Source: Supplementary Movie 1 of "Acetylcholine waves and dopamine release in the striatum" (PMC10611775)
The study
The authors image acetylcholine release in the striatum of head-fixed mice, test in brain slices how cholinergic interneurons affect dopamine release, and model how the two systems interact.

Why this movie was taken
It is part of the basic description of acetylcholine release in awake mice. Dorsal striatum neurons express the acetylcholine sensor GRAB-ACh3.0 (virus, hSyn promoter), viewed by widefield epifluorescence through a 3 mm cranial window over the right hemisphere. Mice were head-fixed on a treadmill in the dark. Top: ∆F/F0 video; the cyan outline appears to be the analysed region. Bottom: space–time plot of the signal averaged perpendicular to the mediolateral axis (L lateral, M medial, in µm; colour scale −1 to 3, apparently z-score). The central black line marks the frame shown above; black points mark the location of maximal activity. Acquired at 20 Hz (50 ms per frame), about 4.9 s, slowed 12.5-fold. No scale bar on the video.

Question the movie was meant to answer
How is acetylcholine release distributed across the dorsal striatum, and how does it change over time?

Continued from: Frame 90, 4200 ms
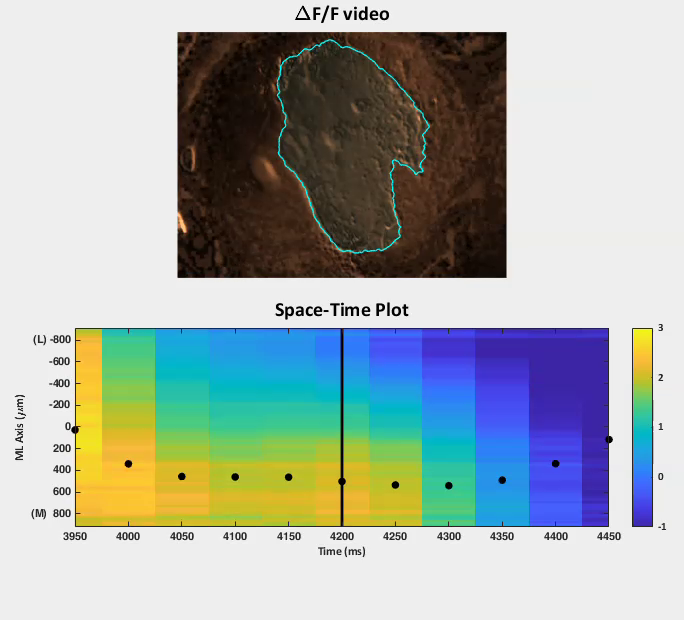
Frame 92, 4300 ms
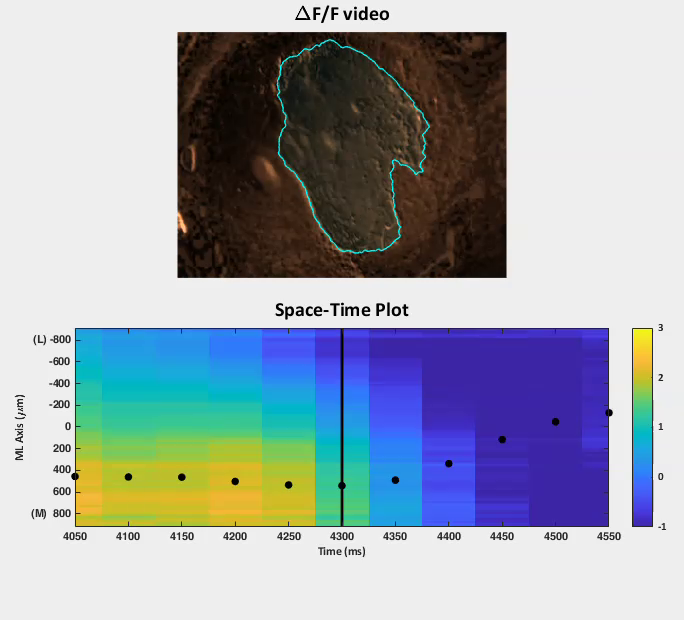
Medial cholinergic interneurons end their sustained release, while lateral tissue sinks further below its usual level. Medial signal eases only slightly, from about 2.2 to 2.0, by 4250 ms, then drops to roughly 1.4 in a single frame. Acetylcholinesterase was presumably working throughout, so the abrupt change points to lost supply rather than faster clearance.

Lateral tissue starts this fall about 100 ms before the medial side: the far lateral strip slides steadily from about 0.3 at 4150 ms to -0.75 at 4300 ms, and the centre turns down between them, after 4200 ms. Drive has probably been withdrawn in sequence across regions that were already releasing at different levels, and they still differ by about 2 units at 4300 ms. Lateral tissue has not just released strongly, so this new fall is hard to blame on burst after-hyperpolarisation; delayed dopaminergic inhibition remains possible.

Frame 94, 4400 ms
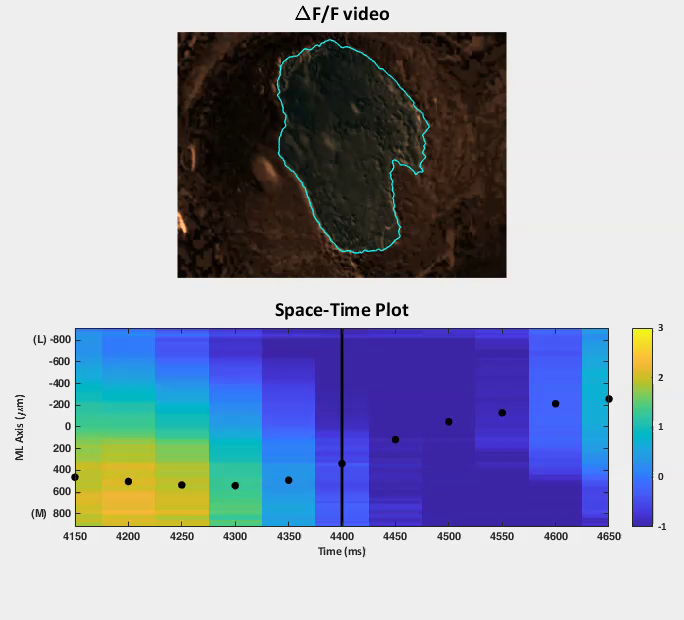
Cholinergic release is shutting down across the dorsal striatum, now including medial tissue. Medial signal falls steadily from about 1.4 to 0.5 to -0.3, and the centre falls almost in parallel, to about -0.8. Lateral tissue has already reached the scale's floor of -1. Signal crosses zero near 4205 ms laterally, 4335 ms in the centre and 4380 ms at the medial edge. Part of that order reflects the lower lateral starting level, but lateral signal also began to fall about 100 ms earlier, so the loss of release probably does sweep from lateral to medial.

After the first two strong events medial signal levelled near zero; here it passes straight through. Lateral signal also drops below the earlier lull, to the depth of its dip at 2550 ms, so reduced tonic firing or a pause seems likelier than ordinary fluctuation. Acetylcholinesterase would then drain the remaining transmitter. Lost excitatory drive or D2 inhibition could cause the pause; blood-volume changes are probably too slow.

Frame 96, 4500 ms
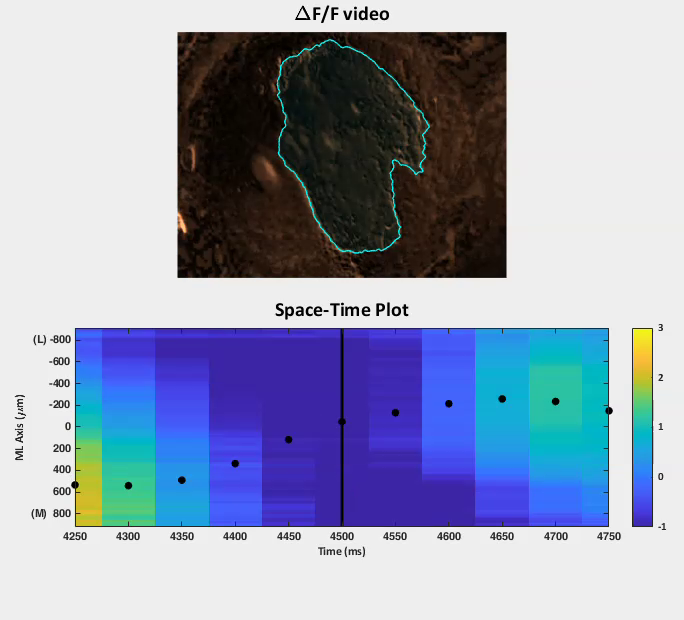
The whole dorsal striatum has now reached its lowest acetylcholine state of the recording so far. Medial signal, about -0.3 at 4400 ms, approaches the scale's floor by 4450 ms and joins lateral and central tissue there by 4500 ms. The floor of -1 is a display limit, but tissue brightness falls only slightly beyond it, to about -1.1 in every region, so the low is similarly deep from lateral to medial. Some tonic release may persist at that level.

Such an even, region-wide low fits a widespread interneuron pause or loss of shared excitation, with acetylcholinesterase draining what remains. Lateral tissue has been near the floor since about 4350 ms and medial tissue only since about 4450 ms. From other work, pauses of 200-300 ms are typical of these cells (PMC8878708), and in slices a thalamically driven burst is followed by a pause that D2 receptors promote (PMC12187130). The marker's smooth shift through this flat field is not evidence of a wave.

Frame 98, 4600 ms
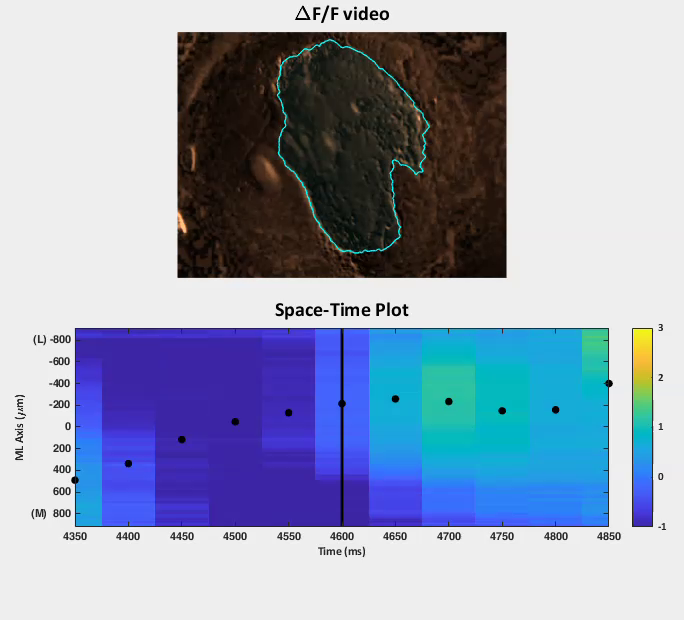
Cholinergic interneurons in lateral and central striatum are resuming release together, while the most medial tissue remains low. From the floor at 4500 ms, signal lifts only slightly at 4550 ms and reaches about -0.2 to -0.3 by 4600 ms, evenly from the lateral side to just medial of the centre. Beyond that it grades down, and the medial edge is still at the floor. This is probably tonic firing returning, since the level is still below zero.

Lateral tissue reached the floor roughly 50-100 ms before the centre, yet both leave it within about 10 ms of each other. Tissue brightness, which continues below the plot's limit, also shows them turning up together. The lateral low therefore lasts longer than the central one. That argues against one similar, locally timed pause in each region and favours input returning to both at once.

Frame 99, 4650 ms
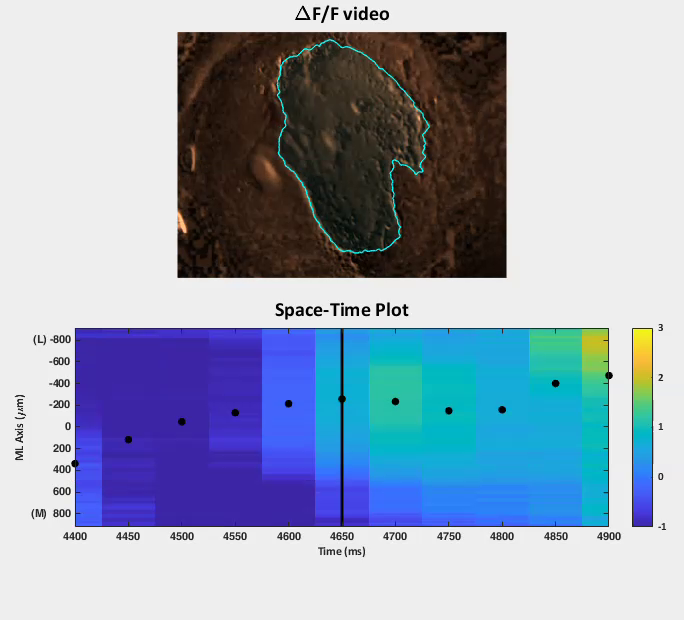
Cholinergic interneurons in lateral and central striatum carry their recovery past baseline into renewed release, and medial tissue begins to follow. Signal rises from about -0.3 to 0.4 at the lateral edge and 0.6-0.7 in latero-central tissue, while medial tissue beyond 500 µm leaves the floor for about -0.5 to -0.65. The medial lift resembles the lateral step one frame earlier, and medial tissue also reached the floor about 100 ms later. A locally timed pause could account for that, although later medial input fits equally well. The regions do not pause for equal times: the low lasts about 240 ms laterally, 145 ms in the centre and 175 ms medially.

Between the centre and 550 µm signal declines as a smooth slope rather than a border. The edge that seemed to lie near 450-500 µm one frame earlier is simply where signal met the bottom of the scale. Medial interneurons are therefore recruited more weakly and later, not cut off from their neighbours.

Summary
Striatal cholinergic interneurons release acetylcholine, and acetylcholinesterase clears it quickly, so GRAB-ACh3.0 tracks recent local release. After a modest event near -350 ms, a strong one peaked laterally at 300 ms and medially at 550-600 ms. A weak event around 1150-1450 ms again crested laterally one frame before medially, with a late central plateau. At 1900-1950 ms almost the whole region started together, but peaks still ran from lateral to medial (2100-2250 ms). The strongest event, at 3350-3400 ms, exceeded the display scale and ran from medial to lateral; a brief medial rebound followed at 3650 ms. Lateral tissue then led again from 3800 ms, and medial release persisted until about 4250 ms. By 4500 ms the whole region reached the scale's floor, probably through an interneuron pause or lost excitation. Lateral and central tissue recovered first, and the plot shows another lateral-led rise by 4900 ms. Shared drive with regionally staggered input, local relay and dopaminergic braking could all contribute; the movie cannot separate them.

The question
Partly answered. Acetylcholine release is neither uniform nor fixed in place: it comes in brief, region-wide episodes whose activity often shifts along the mediolateral axis, usually from lateral to medial but once in reverse. The 500 ms and 2250 ms frames show the usual order, 3650 ms the end of the medial-led event with medial rebound, 4200 ms a sustained medial-lateral difference, and 4500 ms a shared low. The order resembles travelling waves, but regional inputs arriving in sequence would look the same, and some crossings approach the 50 ms sampling limit. The plotted maximum follows the weighted centre of activity, so front speeds taken from it are rough. Averaging hides the other axis, along which the front is sometimes oblique, and scattered light blurs borders. The study's second movie, with a chemically different sensor and a lens, also shows activity alternating between lateral and medial tissue, but two short recordings cannot show how typical the pattern is.

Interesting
1. Starting and stopping seem separately timed. Onset at 1900-1950 ms was nearly simultaneous, yet peaks and shut-off were ordered; stopping spread from over 300 ms in the first strong event to under 100 ms in this one. Excitation and braking may be controlled separately. Moderately sure of the timing, unsure of the cause. Test: faster imaging over many events, with D2 or nicotinic blockers.
2. Medial release held near 2-2.2, and the centre near 1.4, from 4050 to 4200 ms while lateral tissue fell to zero. Continuing regional input could sustain it; in other work both cortical and thalamic glutamate are needed for striatal acetylcholine release (PMC10511323). Confident in the plateau; its cause is a guess. Test: image cortical or thalamic axon calcium alongside acetylcholine, then silence each input.
3. The region-wide low near 4500 ms may be a coordinated interneuron pause, similarly deep everywhere (about -1.1 from tissue brightness) and lasting roughly 145-240 ms, with medial tissue recovering last. Moderately sure, because haemodynamics were not controlled here. Test: record identified interneurons alongside acetylcholine and dopamine sensors, with a mutant-sensor control.

